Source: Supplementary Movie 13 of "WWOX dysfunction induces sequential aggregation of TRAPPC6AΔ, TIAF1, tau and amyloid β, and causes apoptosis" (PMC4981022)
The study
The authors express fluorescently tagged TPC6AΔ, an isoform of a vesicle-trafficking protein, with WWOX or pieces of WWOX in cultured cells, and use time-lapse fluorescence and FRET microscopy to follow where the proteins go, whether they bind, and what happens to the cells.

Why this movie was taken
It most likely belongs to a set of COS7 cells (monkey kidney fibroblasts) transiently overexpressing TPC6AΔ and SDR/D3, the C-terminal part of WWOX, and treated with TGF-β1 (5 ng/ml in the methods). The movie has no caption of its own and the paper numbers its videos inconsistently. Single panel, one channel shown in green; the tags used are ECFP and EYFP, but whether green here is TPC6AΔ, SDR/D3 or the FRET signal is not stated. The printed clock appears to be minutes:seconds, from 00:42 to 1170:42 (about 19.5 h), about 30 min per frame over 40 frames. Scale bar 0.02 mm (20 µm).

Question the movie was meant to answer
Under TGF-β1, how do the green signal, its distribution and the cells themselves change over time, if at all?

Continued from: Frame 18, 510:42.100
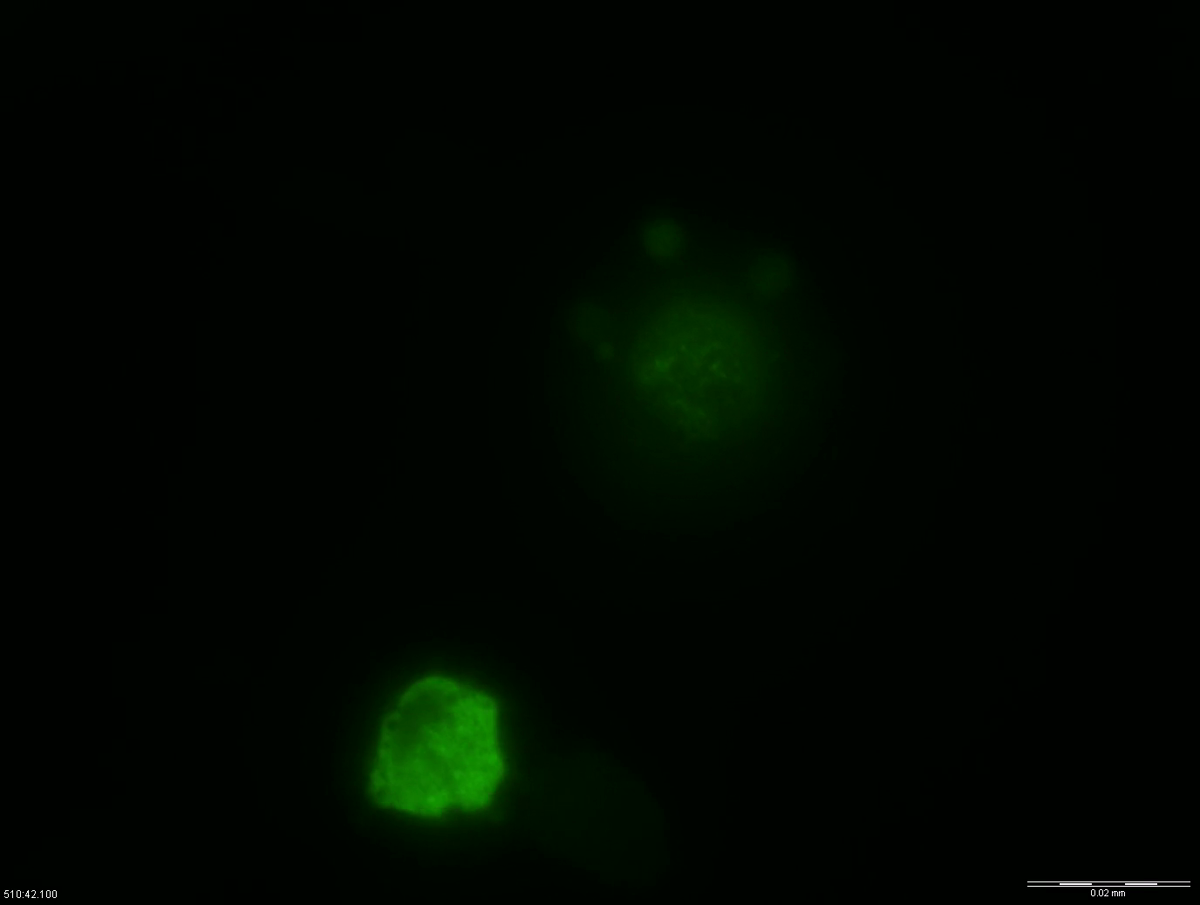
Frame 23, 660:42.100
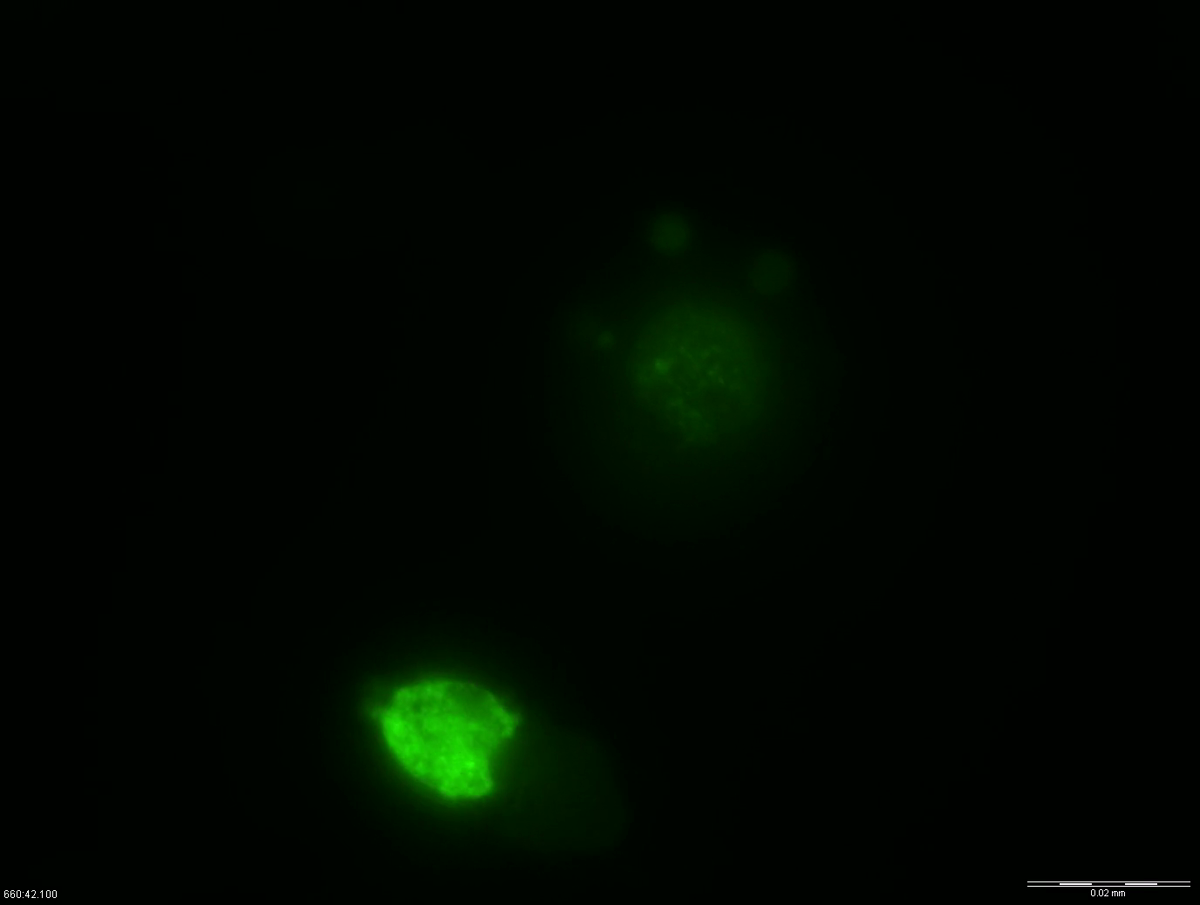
The surviving COS7 cell keeps reshaping its cortex without respreading, so it is probably still alive but weakly anchored. It tapers to a wedge within the first half hour, rounds up with small edge projections, then narrows and ends with two pointed corners and a notch facing the faint neighbour. Contraction against a few shifting adhesions would explain the early changes; the final notch lies where the faint cell presses against it in transmitted light, so contact probably shapes that side. No large apoptotic blebs form.

Its total light rises by about a third, steadily and slightly faster in the first hour, while the dead cell's does not. Because its footprint shrinks modestly, packing adds to the mean brightness but cannot create the extra total light; synthesis remains the best explanation. The dim oval, probably the nucleus, sharpens and then appears smaller at the cell's edge before fading, which suggests rotation or overlying cytoplasm. The protein stays cytoplasmic and mottled, without a dominant aggregate.

The faint cell's far edge draws in about 5 µm, mostly in the last hour, and it brightens slightly, partly through glow from the survivor; this could be contraction or movement toward it. The dead cell's remains stay nearly fixed.

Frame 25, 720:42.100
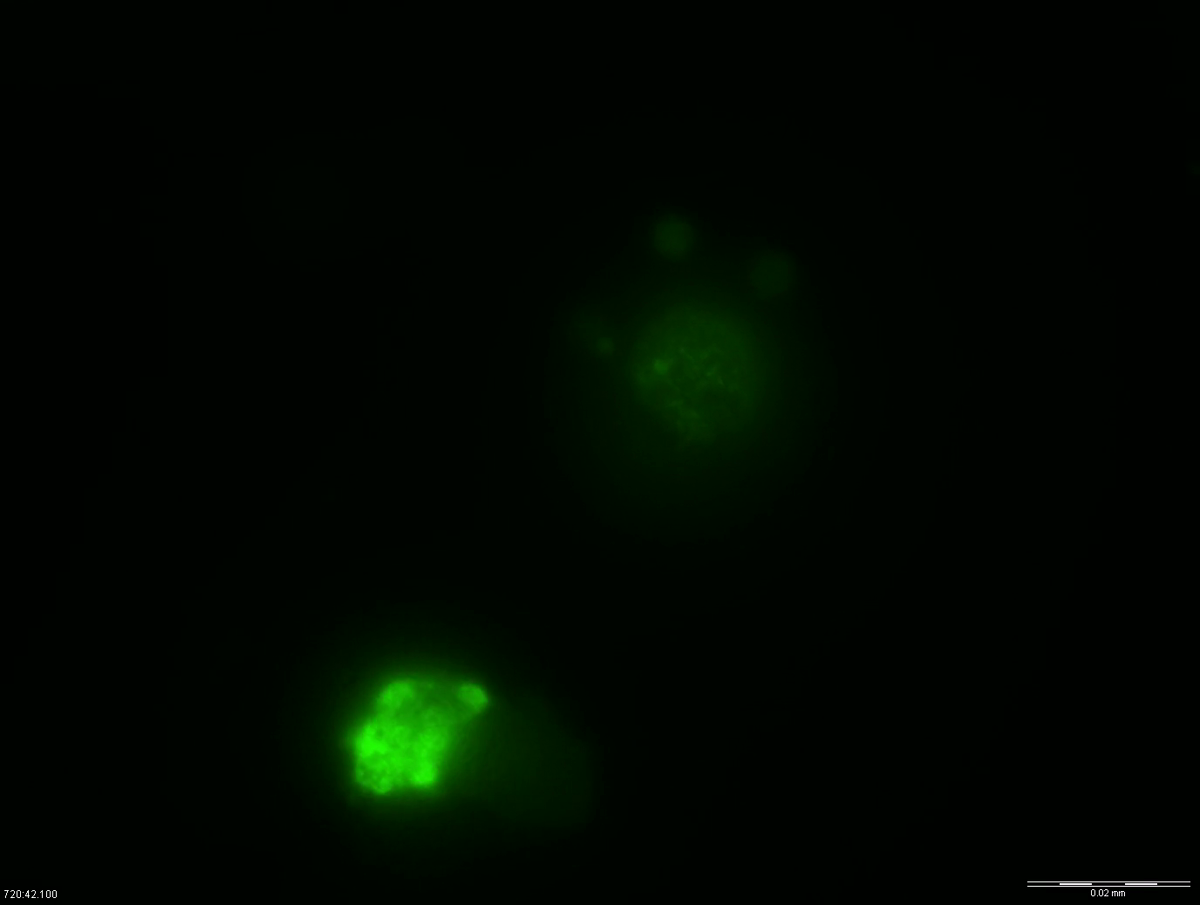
The surviving COS7 cell and its faint neighbour move together, about 4 µm away from the faint cell's outer side and mostly in the second half hour. Because the dead cell stays put, stage drift is unlikely. The two may adhere to each other, or the faint cell may be pushing its loosely anchored neighbour; the earlier inward shift of the faint cell's far edge now looks more like whole-cell movement. Transmitted light of the same field shows both cells rounded and pressed together, without a spread leading edge.

The survivor also keeps remodelling its cortex. It stretches to about 19 µm with a broad lobe, then shortens and shows two rounded lobes flanking a dim zone. That zone is probably the nucleus, which transmitted light places near the same edge, with protein-filled cytoplasm bulging around it. The lobes could be protrusions or early blebs, but none separates and the signal stays strong, so death is not shown.

The protein remains mottled and cytoplasmic. Its total light gains only about 6%, all in the first half hour, so the accumulation slows.

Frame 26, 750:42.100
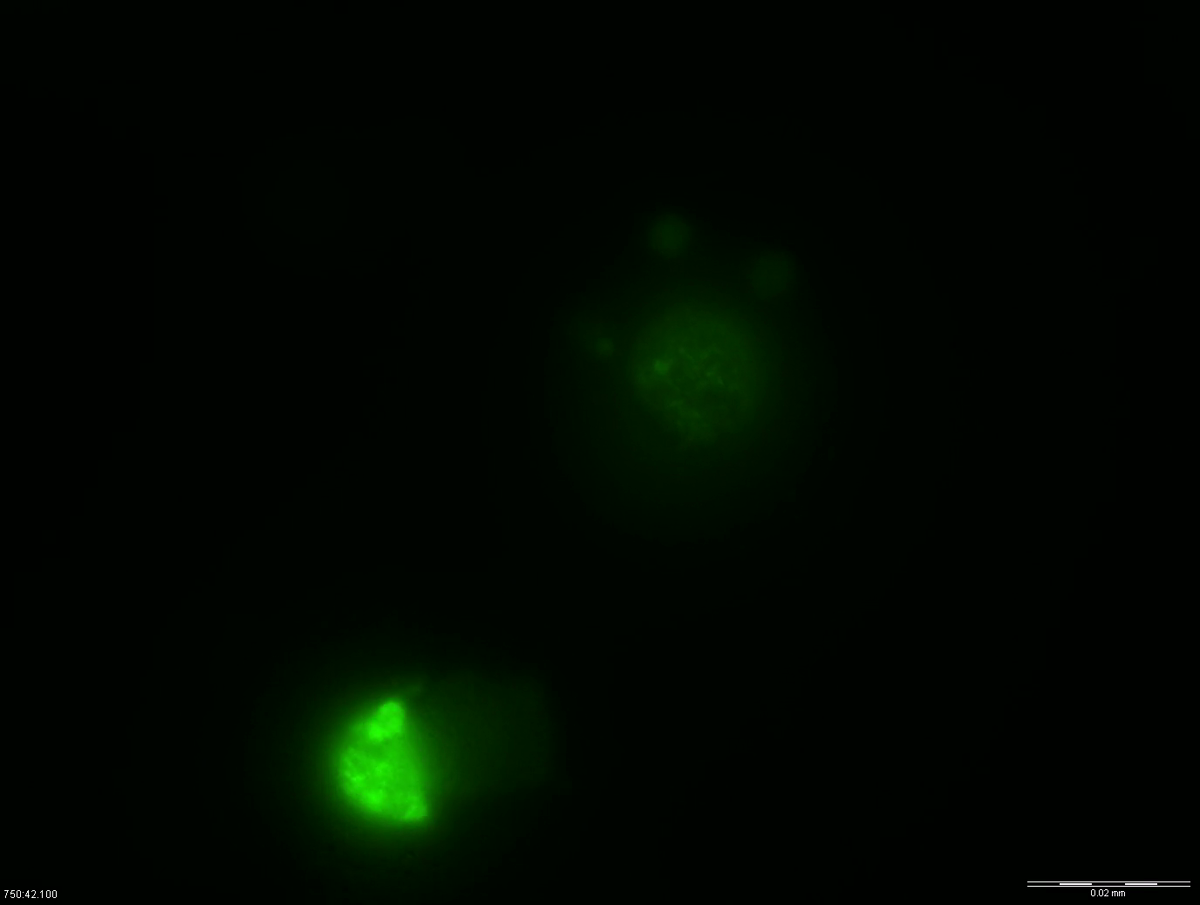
The survivor and its faint neighbour now behave like a touching pair that pivots. The survivor's side facing the faint cell flattens into a straight, roughly 15 µm edge, while its free side bulges into a smooth arc. It narrows from about 17 to 11-12 µm. The faint cell's outer edge advances another 5 µm or so toward it, but the two also slide past each other in opposite directions along their shared border. Transmitted light shows two rounded bodies flattened against each other with no spread leading edge, so contraction and rolling of weakly anchored cells fit better than crawling; cell-cell adhesion could also flatten that border.

The two lobes give way to one bright lobe at the end of the border, with a thin, dim strand reaching from it toward the faint cell, perhaps a retraction fibre or membrane tether. Their reversibility favours cortical protrusions over progressive apoptotic blebbing. The dim nuclear zone is no longer distinct, probably through rotation, while the protein stays bright and mottled without clear accumulation. The dead cell remains unchanged.

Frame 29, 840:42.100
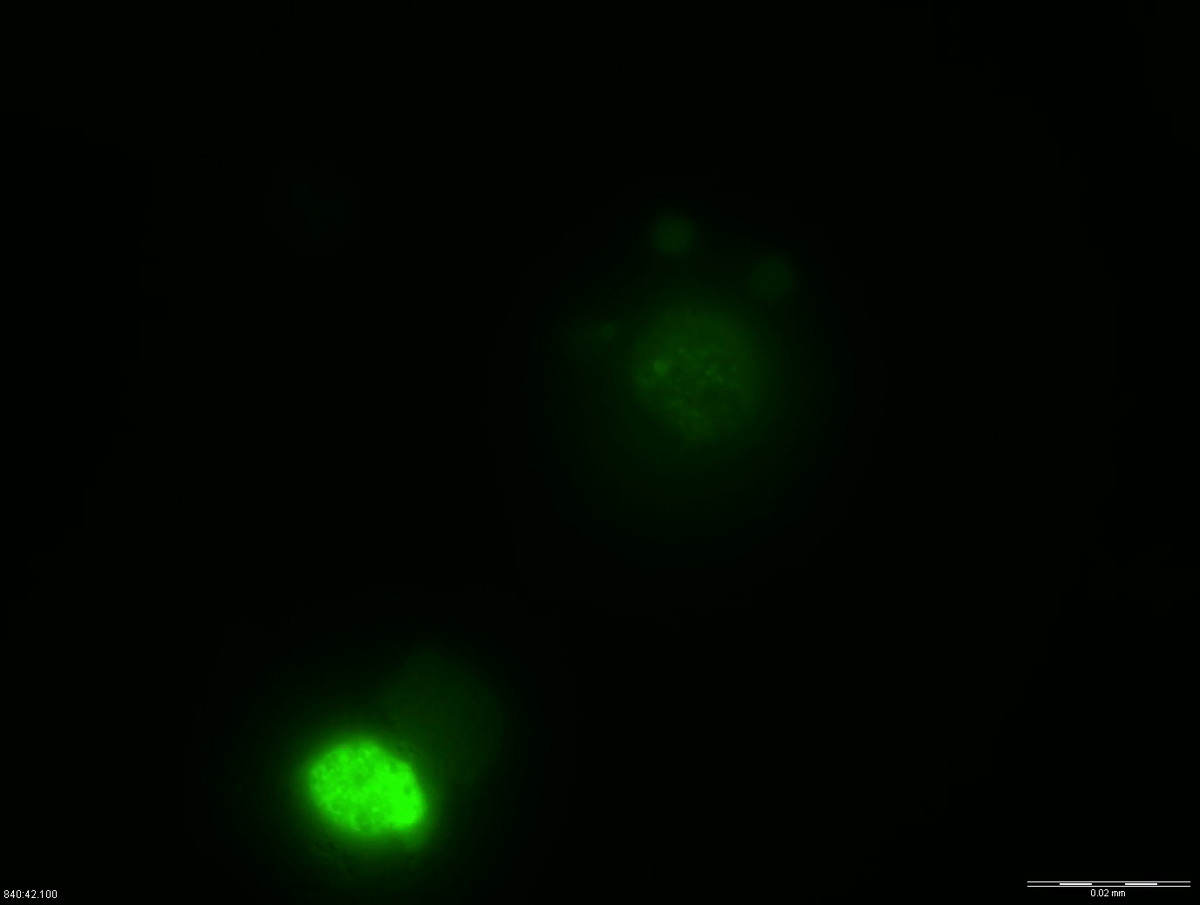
The survivor stays alive and contractile, briefly stretching and then rounding up against its faint neighbour. In the first half hour it absorbs its bright lobe and lengthens to nearly 20 µm, its straight border turning to face the faint cell obliquely and a thin strand at one end. It then shortens to a smooth oval about 12 by 15 µm. Adhesions probably hold briefly, then give way to cortical tension. The faint cell's outer edge advances another 6 µm and its body shifts along the survivor; both cells look round in transmitted light, so this is probably rolling about a shared contact. The border swings back and forth, so this is not one steady pivot.

The survivor's signal rises again in two ways. Its total light gains about 8% while it is stretched, which packing cannot explain and further synthesis could. Its mean then climbs while the total stays level and the footprint shrinks, as expected from packing. The brightest parts reach the display ceiling by the end, so a further increase could be hidden. A dim, probably nuclear oval briefly reappears, and small vacuole-like dark spots remain, without a dominant aggregate. The dead cell's remains barely change.

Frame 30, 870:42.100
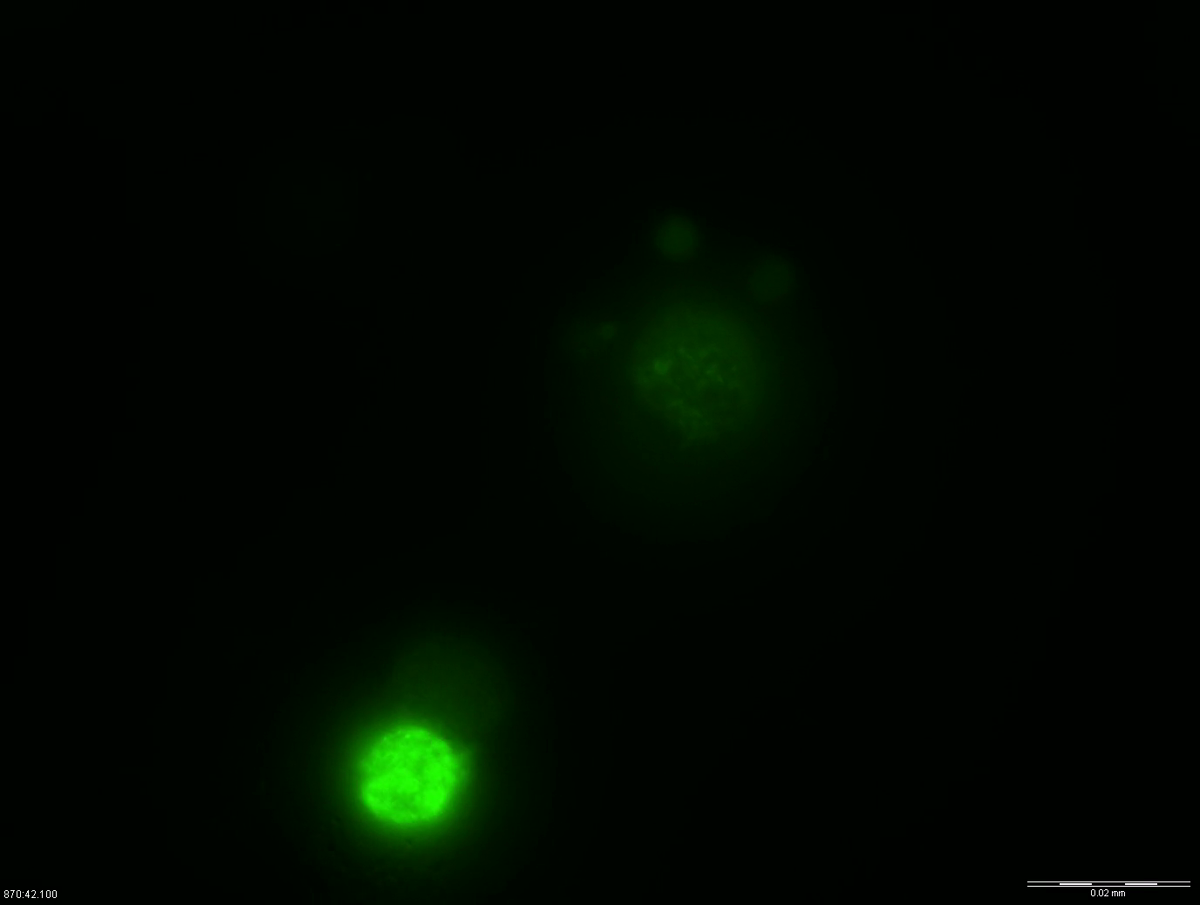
The survivor rounds up further and swings around its faint neighbour, as expected if it is alive but held by only a few adhesions. Its oval body becomes nearly circular, about 12-13 µm across, while its centre shifts 5-6 µm along the faint cell's flank. The faint cell's outline moves only about 2-3 µm, in a different direction, and the dead cell stays fixed, so drift cannot explain this. The survivor reverses its earlier travel, so the faint cell does not simply push it one way; rolling about a shared contact or the survivor's own cortical contraction fits better. A small pointed projection on its leading side may be a remaining adhesion or a short protrusion.

The tagged protein stays bright, but its mottling coarsens into broad patches divided by dim, curved bands. Rotation, cytoplasmic folding or focus could produce this, so it does not establish aggregation. Without separated blebs or signal loss, death is not evident.

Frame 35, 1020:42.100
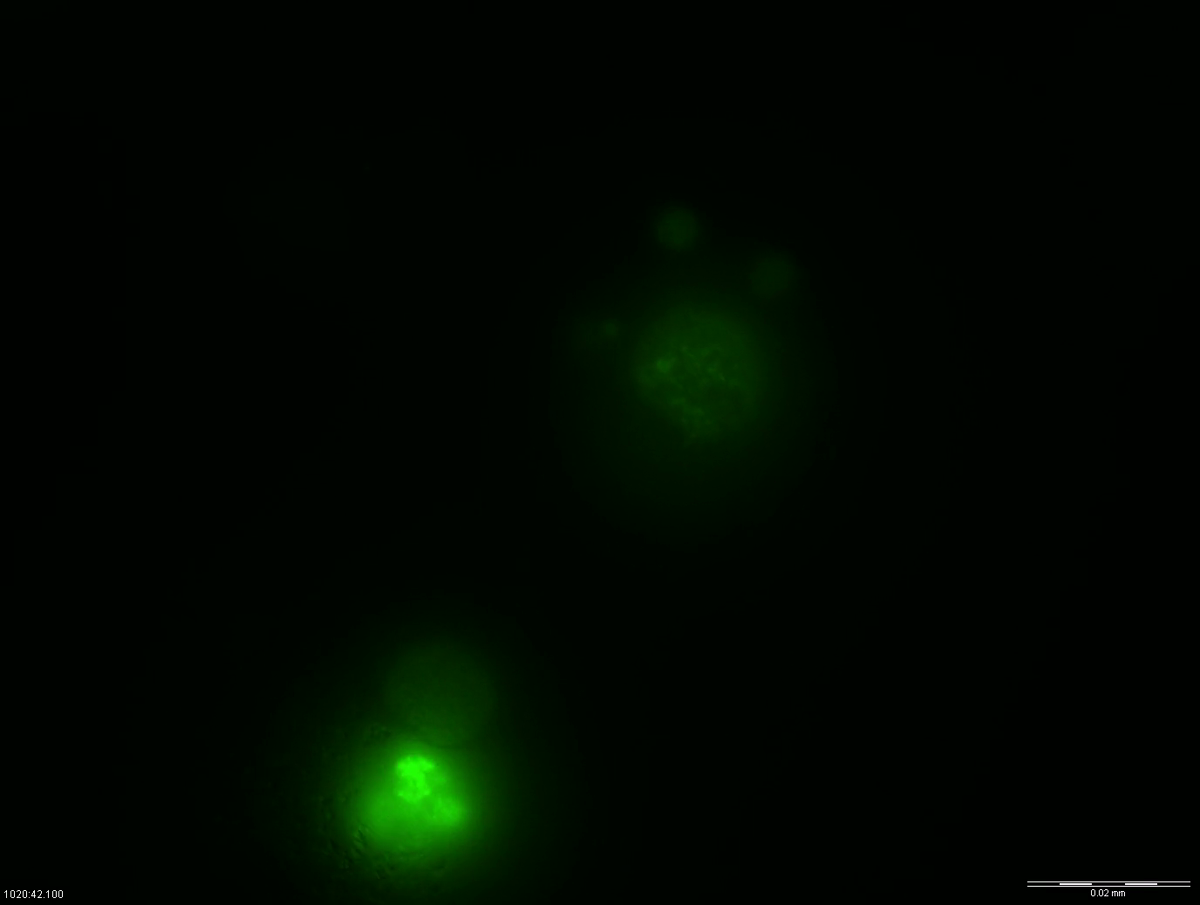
The survivor stops behaving like a rounded but intact cell and begins blebbing or breaking up, so apoptosis is now probable, about 12 hours after the central cell blebbed. It stays compact and nearly circular, about 11 µm across, for the first hour. A small projection then appears on the side away from the faint cell and is gone half an hour later, when a bud faces the faint cell. In the last half hour the labelled body resolves into a smooth, dimmer lobe and two mottled, brighter parts, the larger about 5 by 6 µm, although transmitted light still shows one enlarged cell rather than separate pieces.

The smooth lobe is either a large bleb filled by soluble protein or part of the body lifted out of focus, while the mottled parts may hold condensed cytoplasm and organelle-bound protein. Total light falls only about 4% in that last half hour, so spreading and focus explain the dimming better than leakage; aggregation is not established. The granules beside the cell belong to clumps of extracellular material seen across the field in transmitted light, so they are not good evidence of membrane shedding.

The faint cell shows a smooth, round outline about 13 µm across, rounded but intact. The dead cell is unchanged.

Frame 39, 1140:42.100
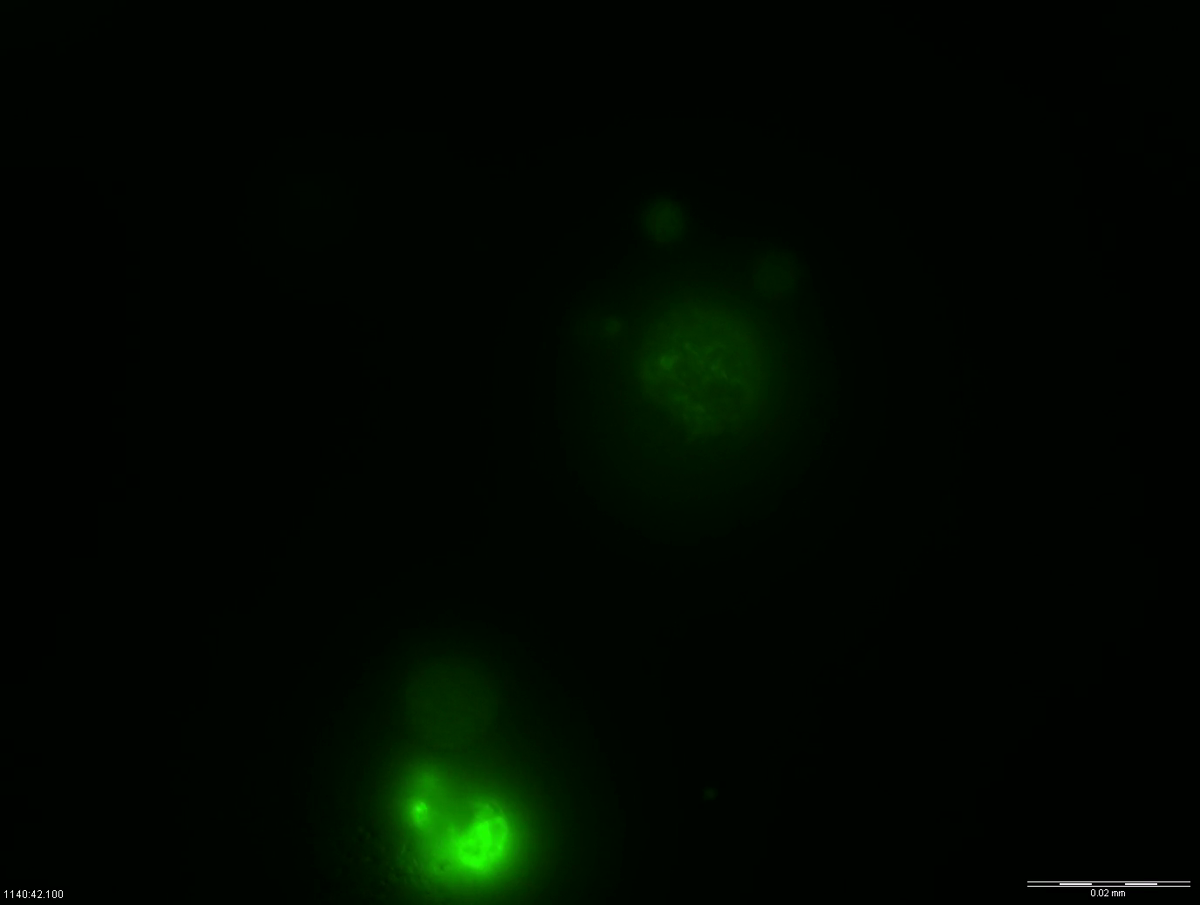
The survivor keeps blebbing or fragmenting for two hours, which strengthens the case for apoptosis without proving it. In the first half hour its mottled parts give way to a compact ball about 4 µm wide beside the faint cell, over a dimmer, smooth body. The ball blurs, then is replaced by a paired lobe. By the end a 2-3 µm bright body and a dim lobe lie apart from a mottled mass about 7-9 µm long. Persistent actomyosin contraction would explain these rearrangements, whereas the central cell's remains froze soon after blebbing; loose fragments turning over is the alternative.

The tagged protein stays bright, so wholesale leakage through a ruptured membrane is unlikely. The bright bodies are probably cytoplasm-filled blebs or fragments, not proven aggregates. The earlier smooth lobe may have been out-of-focus cell body rather than a bleb, since mottled texture now appears there.

The faint cell narrows from about 13 to 11 µm, mostly at the end, through shrinkage or focus.

